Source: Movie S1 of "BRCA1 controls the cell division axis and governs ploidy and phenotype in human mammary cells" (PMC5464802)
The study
The authors reduce BRCA1 with lentiviral shRNA in non-tumorigenic human mammary epithelial cells and use live imaging to study cell division and the daughter cells.

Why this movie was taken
It films single cells, without neighbours, on fibronectin-coated L-shaped micropatterns, so that every cell receives the same defined adhesive cue. The cells are MCF-10A-TUBA1B-RFP, whose alpha-tubulin is tagged with RFP at its own locus; the grey signal is taken to be this tubulin, marking microtubules and the mitotic spindle. Three panels, each with one cell: left, NHP (non-hairpin control); middle and right, shRNA against BRCA1 (shBRCA1). Cells were transduced 72 hours earlier. The red line is a fixed reference drawn by the authors, parallel to the hypotenuse of the L; the pattern itself is not visible. Each panel has its own clock in minutes, starting at 0; the clocks need not agree later. No scale bar is given.

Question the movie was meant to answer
How do the spindle and the division axis lie relative to the L-shaped pattern during division, in control and BRCA1-depleted cells?

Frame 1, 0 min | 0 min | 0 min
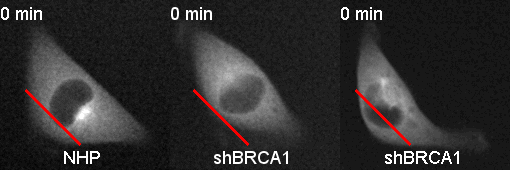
Each of these mammary epithelial cells is alone on an L of fibronectin, anchored along the two arms and spanning the adhesion-free gap between their ends. That explains the roughly triangular outlines, with the cell in the right panel more concave and drawn out into thin tips. In other cells on L patterns, retraction fibres keep a memory of the adhesions as the cell rounds for mitosis. Cortical LGN, NuMA and dynein then pull on astral microtubules, typically aligning the spindle with the hypotenuse, here the reference line. BRCA1, with BARD1, also acts at centrosomes and in spindle assembly, so the experiment asks whether its loss disturbs this alignment.

No cell has rounded or built a spindle yet. All three nuclei still exclude tubulin, so their envelopes are probably largely intact. The control has an intense tubulin focus pressed into an indentation of its nucleus, probably maturing centrosomes nucleating more microtubules in late G2 or prophase. The right-hand BRCA1-depleted cell has a weaker focus over a distorted nucleus and may be at a similar stage. The middle one has only a diffuse perinuclear brightening beside a smooth nucleus, so it is probably earlier. These differences may reflect timing or focal plane rather than BRCA1 loss.

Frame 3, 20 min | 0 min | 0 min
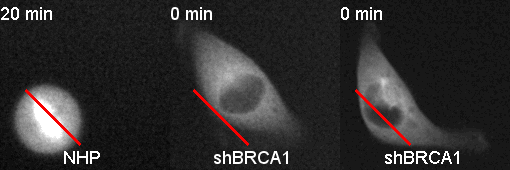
The control cell enters mitosis and builds a bipolar spindle within 20 minutes, which supports the earlier reading of late G2 or prophase. By 10 minutes the tubulin-free nucleus has gone, so the envelope has broken down. Two intense tubulin foci, probably the separated centrosomes, lie within the former nuclear region, about half a nuclear width apart, as the ends of a compact early spindle. Eg5 motors probably drove the separation. This axis is already within about 7° of the reference line while the cell is still partly spread, so orientation is set, at least initially, before rounding is complete.

By 20 minutes the cell has let go of the arm ends and rounded up toward the corner of the L, probably through cortical actomyosin tension and osmotic swelling. Its dense spindle has lengthened by roughly a quarter and remains close to the line, tilted about 15°, though saturation hides the poles. Without a chromosome label, metaphase cannot be confirmed.

Both BRCA1-depleted panels are held at 0 minutes, so their unchanged cells do not indicate delayed mitosis.

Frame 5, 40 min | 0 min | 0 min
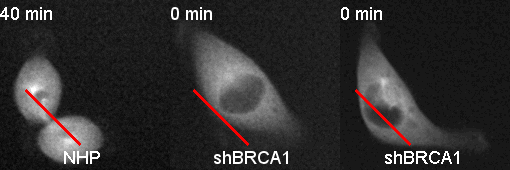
The control cell leaves mitosis and divides nearly along the axis its spindle already held. At 30 minutes it is still round, but the dense tubulin has a weaker band between two half-spindles, probably the chromosome plate or early anaphase separation. By 40 minutes a deep furrow separates two similarly sized daughters, so anaphase and most of furrow ingression fit within about 10 minutes. APC/C-driven loss of cyclin B and securin probably triggered this, and RhoA and actomyosin then constricted the equator.

The dense spindle has collapsed to small tubulin foci. In the upper daughter, one lies on the polar side of a tubulin-poor region, probably a centrosome beside reforming chromatin. The line joining the daughters stays roughly 10–15° from the reference, so cytokinesis preserved the spindle's orientation.

Each daughter is already elongating along a different arm of the L, probably re-spreading along retraction fibres. Abscission cannot be judged here. Both BRCA1-depleted panels are still held at 0 minutes.

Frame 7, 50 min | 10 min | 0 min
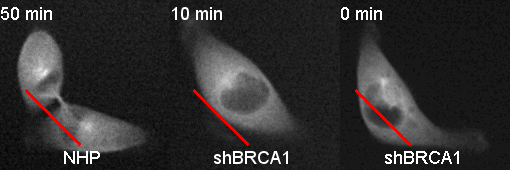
The control daughters are in late cytokinesis and still joined: by 50 minutes the furrow has narrowed to a thin bridge containing tubulin, whose filaments fan into both cells. These are probably the remains of central-spindle microtubules, bundled by PRC1 and kinesins into a midbody, so abscission is not visible yet. In each daughter a tubulin focus, probably the centrosome, lies on the far side of a tubulin-poor region, probably the reforming nucleus, from the bridge. The line between the foci and the bridge itself both run within about 10° of the reference, so re-spreading along the two arms has not disturbed the division axis.

The middle BRCA1-depleted cell has now begun its own sequence. In 10 minutes its smooth nucleus has become indented beside a slightly more concentrated tubulin focus, resembling the control at its start, so it may be nearing prophase. Its nucleus still excludes tubulin and no bipolar spindle is visible, so alignment cannot be judged. The right-hand cell remains held at 0.

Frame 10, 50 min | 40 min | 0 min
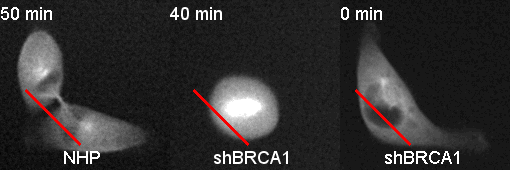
The middle BRCA1-depleted cell enters mitosis and forms a dense, elongated spindle, but one poorly aligned with the reference line. By 20 minutes an intense tubulin focus indents the nucleus, probably centrosomes recruiting more γ-tubulin. By 30 minutes tubulin has pushed into the nuclear region, with a second focus there, so the envelope is deeply invaginated or starting to break down. By 40 minutes the cell has rounded. From intense focus to rounded cell takes about 20 minutes, as in the control, so spindle assembly is not obviously slow here.

The spindle's long axis, presumably pole to pole although saturation hides the poles, lies about 50° from the line, against 10–15° in the control. The two foci at 30 minutes lay closer to the line, perhaps 25° off; if they were the poles, the spindle turned during rounding. Weakened astral or cortical dynein pulling could explain this, but one cell cannot establish it, and the spindle may still rotate. The control and right-hand panels are held.

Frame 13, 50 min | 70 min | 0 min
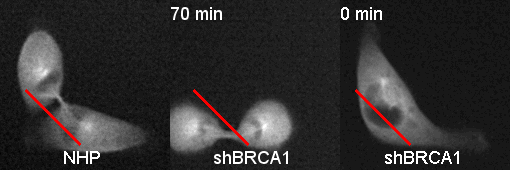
The middle BRCA1-depleted cell divides, and its misaligned spindle never corrects to the reference line. While the cell stays round, the spindle swings from about 45° off the line at 50 minutes to roughly 65° at 60. The daughters then separate at 70 minutes about 45° off it, against 10–15° in the control. This wandering fits weak or unbalanced cortical pulling on astral microtubules, though a poor grip by retraction fibres could do the same. The blurred cell edge suggests it rose out of focus, so some tilt in depth may be hidden.

Spindle function itself seems intact: anaphase and most of furrowing fit within 10 minutes, leaving two similar-looking daughters, one partly outside the panel. A tubulin-containing bridge joins them, and a focus, probably the centrosome, lies on the polar side of a tubulin-poor region in the fully visible daughter. The cell stayed round about one frame longer than the control, too little to call a delay. The other panels are held.

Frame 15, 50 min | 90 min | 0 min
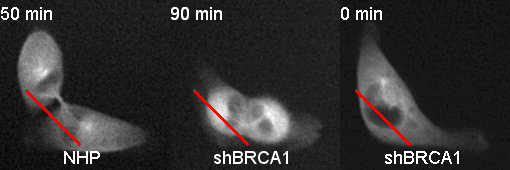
The middle BRCA1-depleted cell's daughters are back together and starting to re-spread, so their final arrangement no longer records the axis on which they divided. The long bridge shortens by 80 minutes and draws both daughters fully into the panel, probably as the cortex relaxes and retraction fibres pull them back onto the fibronectin. By 90 minutes they are pressed together, with faint protrusions reaching along both arms. The line between the cell bodies is about 55–60° off the reference at 80 minutes but only about 35° at 90 (about 45° between their tubulin foci), so they turn toward the line after division; this is adhesion-driven repositioning, not late spindle correction.

Tubulin-poor regions, probably re-forming nuclei, have enlarged. In the daughter that was fully visible at separation, a straight tubulin strand runs from the junction between the sisters to the focus, probably the centrosome, with one tubulin-poor region on each side, at both 80 and 90 minutes. The strand is probably a bundle left from the central spindle, crossing or indenting one re-forming nucleus, though a truly divided nucleus is not excluded. At 90 minutes it still reaches across the junction, so a short bridge probably persists. The indentation between the cells is shallow; probably they adhere, but furrow regression cannot be excluded. The other panels are held.

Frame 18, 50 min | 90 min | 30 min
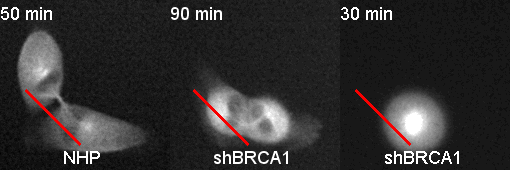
The right-hand BRCA1-depleted cell enters mitosis with its poles initially aligned, but that alignment is no longer evident once it rounds. At 10 minutes two tubulin foci, probably separated centrosomes, lie on opposite sides of a nucleus that still excludes tubulin. Eg5 and envelope-bound dynein probably moved them apart before breakdown. Their axis is almost parallel to the reference. By 20 minutes tubulin cuts between two remaining tubulin-poor lobes, probably as the envelope is deformed and gives way, and the foci sit about 10° off the line. In RPE-1 cells, prophase centrosomes are placed by nuclear cues, on the shortest nuclear axis, rather than by the cortex [PMC10791920], so this early alignment need not mean that the cell has read its adhesions.

By 30 minutes the cell has withdrawn from both arms and rounded. Its dense tubulin is now a compact, nearly circular mass, only about half as long as the control's spindle and 60% as long as the middle cell's. A turn within the plane would not shorten it, so the spindle is probably tipped in depth, although a small spindle or loss of focus could contribute. Its slight elongation, 50–60° off the line, is weak evidence of direction. The possible defect therefore includes keeping the spindle parallel to the substrate. The other panels are held.

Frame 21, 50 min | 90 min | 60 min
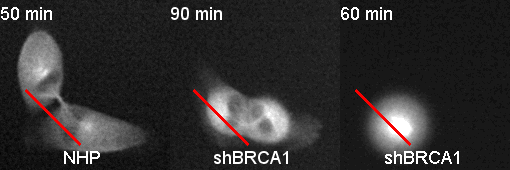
The right-hand BRCA1-depleted cell stays in mitosis without dividing, and its spindle appears to keep shifting, probably while tipped out of the plane. It is round from 30 through 60 minutes with no furrow, longer than the control (furrowed 20 minutes after first appearing round) or the middle cell (30 minutes). The spindle assembly checkpoint may be delaying anaphase while kinetochore attachments are completed, but one cell, or light stress, could also explain this.

By 40 minutes the cell has moved toward the corner of the L, probably pulled by retraction fibres. At 40 and 50 minutes its dense tubulin is elongated within about 5° of the reference, with the brightest part toward one end; by 60 it is compact and more even again, with only a weak elongation 20–30° off. It never exceeds about three quarters of the length of the middle cell's spindle. A tilted spindle with one pole in better focus would look like this; changing, unbalanced dynein pulling on astral microtubules could be rocking it. The near-parallel view at 40–50 minutes therefore does not prove alignment. Blur, saturation and the line covering one flank leave the poles unresolved, so the division axis remains open. The other panels are held.

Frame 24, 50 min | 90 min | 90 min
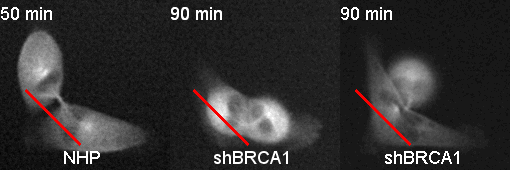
The right-hand BRCA1-depleted cell finally divides, strongly misaligned and into daughters with unequal access to the fibronectin. By 70 minutes one small, sharply focused daughter sits at the corner of the L, while the other is only a diffuse glow beyond it, so the spindle was probably tipped out of the substrate plane, as its compact outline in the round cell suggested. In projection the line between the daughters lies about 55° off the reference at 70 minutes and 60–75° later. The elongation along the line at 40–50 minutes therefore did not predict the division axis; it was probably a foreshortened view, or the spindle turned again.

The low daughter re-spreads along both arms within about 10–20 minutes, while its sister stays round over the gap, probably with little fibronectin contact. At 90 minutes a thin tubulin-containing bridge seems to join them, so abscission is probably incomplete. In the control, each daughter took one arm. Division came about 40 minutes after rounding, against 20 in the control, consistent with a prolonged mitosis, though this is one cell. The other panels are held.

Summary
A mammary epithelial cell on an L of fibronectin reads its division axis from its adhesions. In other cells, retraction fibres and cortical LGN, NuMA and dynein pull astral microtubules so that the spindle lies along the hypotenuse [PMC4910015].

The control separated its spindle poles near the reference line by 10 minutes, was round by 20, furrowed by 40, and at 50 had two bridged daughters, each re-spreading along one arm.

The middle BRCA1-depleted cell rounded by 40 minutes with a spindle about 50° off the line. It wandered to roughly 65° and divided by 70 at about 45°. Its daughters then came back together and by 90 had turned toward the line.

The right-hand BRCA1-depleted cell had nearly aligned poles at 10–20 minutes and rounded by 30. Its spindle then looked short and shifting, probably tipped in depth, until it divided by 70. One daughter spread along both arms while its sister stayed round over the gap through 90. Both depleted cells still entered mitosis, built a dense spindle and furrowed, so orientation is the main visible difference; both also stayed round longer than the control (30 and 40 minutes against 20).

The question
The movie answers partly. The control's spindle and division axis lie within about 15° of the reference line from 10 to 50 minutes; the 40-minute frame shows this best. Neither depleted cell divides along it: the middle one separates about 45° off (70 minutes), the right-hand one about 55–75° off in projection (70–90 minutes), probably tilted in depth. The middle spindle turns by about 20° while the cell is round, against less than 10° in the control; the right-hand one changes its apparent direction, but tilt and turning cannot be separated. The division axes are clear; metaphase angles are not, because saturation and blur hide the poles. With one control and two depleted cells, and no rescue, the movie illustrates misorientation after BRCA1 depletion but cannot establish its frequency, cause or mechanism. In a companion movie of the study, a parental MCF-10A cell divides along its line and a BRCA1 185delAG/+ cell about 45° off, again one cell each.

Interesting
First, the right-hand cell had nearly aligned poles before rounding, then lost that alignment and probably tipped out of the plane. BRCA1 may matter more for holding orientation than for setting it, but nuclear cues can place prophase centrosomes without the cortex [PMC10791920], so early alignment may say little about reading the L. HMMR is a candidate link: BRCA1 depletion raises its abundance [PMC3217025], and excess HMMR mispositions HeLa spindles and alters cortical NuMA [PMC5681225]. Confidence is low, since the movie reports none of these molecules. Three-dimensional imaging of centrosomes, EB1, NuMA and LGN, with shRNA-resistant BRCA1 as rescue and HMMR reduction, would test this.

Second, the right-hand cell's daughters inherited unequal adhesion: one took both arms and the other stayed round. This asymmetry is clear to 90 minutes, but its consequence is a guess; in tissue it might favour detachment or different fates. Following sisters for days with YAP, lineage and apoptosis markers would test it.

Third, one of the middle cell's daughters shows two tubulin-poor regions at 80–90 minutes, on either side of a tubulin strand running from the junction to its centrosome. A microtubule bundle crossing or indenting one nucleus is the simpler reading, but a divided nucleus and furrow regression are not excluded. Chromatin, lamin and membrane labels with longer filming would decide.

